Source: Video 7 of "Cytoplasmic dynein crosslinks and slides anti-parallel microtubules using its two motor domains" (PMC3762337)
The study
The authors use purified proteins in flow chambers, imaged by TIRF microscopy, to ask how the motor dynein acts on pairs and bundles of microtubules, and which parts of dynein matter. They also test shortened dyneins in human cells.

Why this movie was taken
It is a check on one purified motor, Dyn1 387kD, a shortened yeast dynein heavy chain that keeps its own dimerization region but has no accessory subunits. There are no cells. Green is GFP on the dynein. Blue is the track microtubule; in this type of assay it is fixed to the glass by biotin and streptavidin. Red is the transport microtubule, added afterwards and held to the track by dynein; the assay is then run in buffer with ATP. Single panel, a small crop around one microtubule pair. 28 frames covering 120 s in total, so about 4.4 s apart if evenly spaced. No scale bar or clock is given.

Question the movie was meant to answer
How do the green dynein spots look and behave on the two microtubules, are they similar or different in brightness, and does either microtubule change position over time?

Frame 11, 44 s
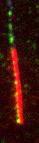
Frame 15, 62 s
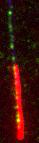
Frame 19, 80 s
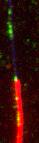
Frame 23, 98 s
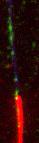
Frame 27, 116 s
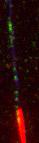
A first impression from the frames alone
The track-end dynein patch may act as a reversible brake on sliding. Seen: the transport microtubule reaches the bright end patch at about 44 s. Sliding stays near full pace to 53 s and then slows in most intervals to 89 s while the patch is bright. The patch is nearly lost from 98 to 107 s, when sliding is close to its original pace. It returns at 111-120 s, when sliding is slow again. Overlap shrinks steadily throughout, so overlap alone cannot produce slow, fast, then slow. Established: a dynein at a track's minus end cannot step further along that track, but its other motor domain could still hold a second filament. Inference: end-parked dyneins grip the passing filament and act as friction, and their loss releases it. Against this, one interval (62-67 s) is fast with the patch bright, speed recovers by 89-93 s just before the patch drops, and the last slowing also coincides with the shortest overlap.

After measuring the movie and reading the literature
Sliding slows near track's end; brake unproven
In one filmed event, a microtubule carried by purified dynein slides unevenly and more slowly once its front runs past the end of its track, but the brightness of the dynein cluster at that end does not follow its speed, so the cluster cannot be called a brake.

Tests that could prove a brake (many GFP-dynein pairs, removal of the patch, tracks whose end is never reached) cannot be run here. The test that can be run, speed against patch brightness in the one event with visible dynein, came out against it.

Dynein binds two antiparallel microtubules and pushes the free (red) one along the fixed track. A bright patch sits at the track end towards which the red one slides, by polarity the minus end (inferred). The first reader proposed that the patch grips the passing filament as a reversible brake.

The ingredients are real. The trailing end moves about 5 px per frame to frame 13, then 3.7, 2.6, back to 4.2-4.6, and finally 2.1. The patch is bright to frame 20, falls to about half by 23-25, and partly returns. Video 6 is the same event in another rendering, 18 frames ahead. Its speeds agree (r=0.92), so the changes are not fitting noise, but it is not a replicate. Its track dye is steady while the patch dims, so GFP was probably lost there rather than lifted out of focus.

The link fails. Raw speed and patch are uncorrelated in both renderings (r=0.07 and 0.15). Sliding recovers before the patch is lost, and the last slowing starts near the patch minimum. A negative correlation appears only after detrending and weakens when the window starts two frames later, so a weak brake is not excluded.

A simpler account, untested, is loss of crosslinking motors as the overlap shrinks, with the few left pausing and reversing as single dyneins do in overlaps (Figure 4 and supplement). Speed follows overlap over the whole movie (r=0.52), but not significantly in frames 11-28 (r=0.35, p=0.16), and overlap green does not predict speed. Late slowing occurs in 2 of 2 events measured; in Video 4 (GST-dynein) it is mild, 2.8 to 2.2, starts only some frames after the front leaves, and has no dip and recovery. Figure 3G bends the same way by eye. Contact of the overhang with glass is a live rival: its tip leaves and re-enters the TIRF field around frames 22-26, though its brightness does not follow speed.

The paper reports end retention, swivelling and single-motor pausing; I found no speed trace or brake. Nearest is end-tag slowdown by PRC1-Kif4A (PMC6200392). Verdict: speed changes and patch dip are real in one event; the brake is not supported.

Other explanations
1) End patch as reversible brake (about 12%). For: detrended r about -0.55; patch dim in fast interval 23-25; returning during the last slow frames. Against: no raw correlation in either rendering; recovery precedes patch loss; final slowing starts near the patch minimum.
2) Overhang contact with glass or glass-bound dynein (about 15%). The extruded front fades out of the TIRF field around frames 22-24 and is bright again by 25-26 as sliding slows. Surface gliding peaks near 40 nm/s versus about 70 for sliding (Figure 3G). Against: overhang brightness does not correlate with speed over frames 21-28 (r=-0.19, p=0.68).
3) Cluster at the trailing end (about 8%). A green spot near y=79 is bright at frames 19-21 as the trailing end passes; sliding recovers as it is left behind. Against: trailing-end green versus speed r=+0.28, p=0.27.
4) Tracking noise or uneven frame intervals (about 5%). Two renderings agree (r=0.92), and leading and trailing ends agree over frames 2-15 (r=0.80), so fitting noise is excluded; uneven intervals are not, since both renderings share them.
5) Other or unresolved (about 15%).
Patch dip as lift or focus artefact: unlikely; track-end dye relative to the upper track is 0.33-0.36 at frames 20-22 and 0.32-0.36 at 23-25. Unbinding and bleaching with later rebinding cannot be told apart.

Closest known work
PMC6200392 (opened, passages), the nearest: PRC1-Kif4A end-tags; constant sliding, slowdown, then stall as end-tags approach; velocity scales with initial overlap. Same: motors at filament ends, instantaneous speed falling as the pair runs off. Differs: kinesin-4 plus PRC1, plus ends, stable stall, no recovery. Left as new: only one dynein-alone event with irregular slowing and one recovery.
PMC3762337 (opened; source): end retention and dynein pausing in overlaps; no braking claim found.
PMC11812572 (opened, passages): dynein-dynactin-NuMA and minus ends; minus-end binding comes from NuMA; no sliding brake in the passages read.
PMC5706958 (not opened, abstract only): NuMA targets dynactin and dynein to minus ends in cells.
Searches found nothing closer.

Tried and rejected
Three patch boxes, raw and bleach-corrected; lag scan -4 to +4 (strongest r is +0.44 at lag -3, the wrong sign for a brake); phase surrogates; circular shifts; green at the trailing end and in the overlap, total and per length (no significant correlation); red overhang brightness; track-end dye as lift control. Using Video 6 as an independent replicate was rejected: registration shows the same event.

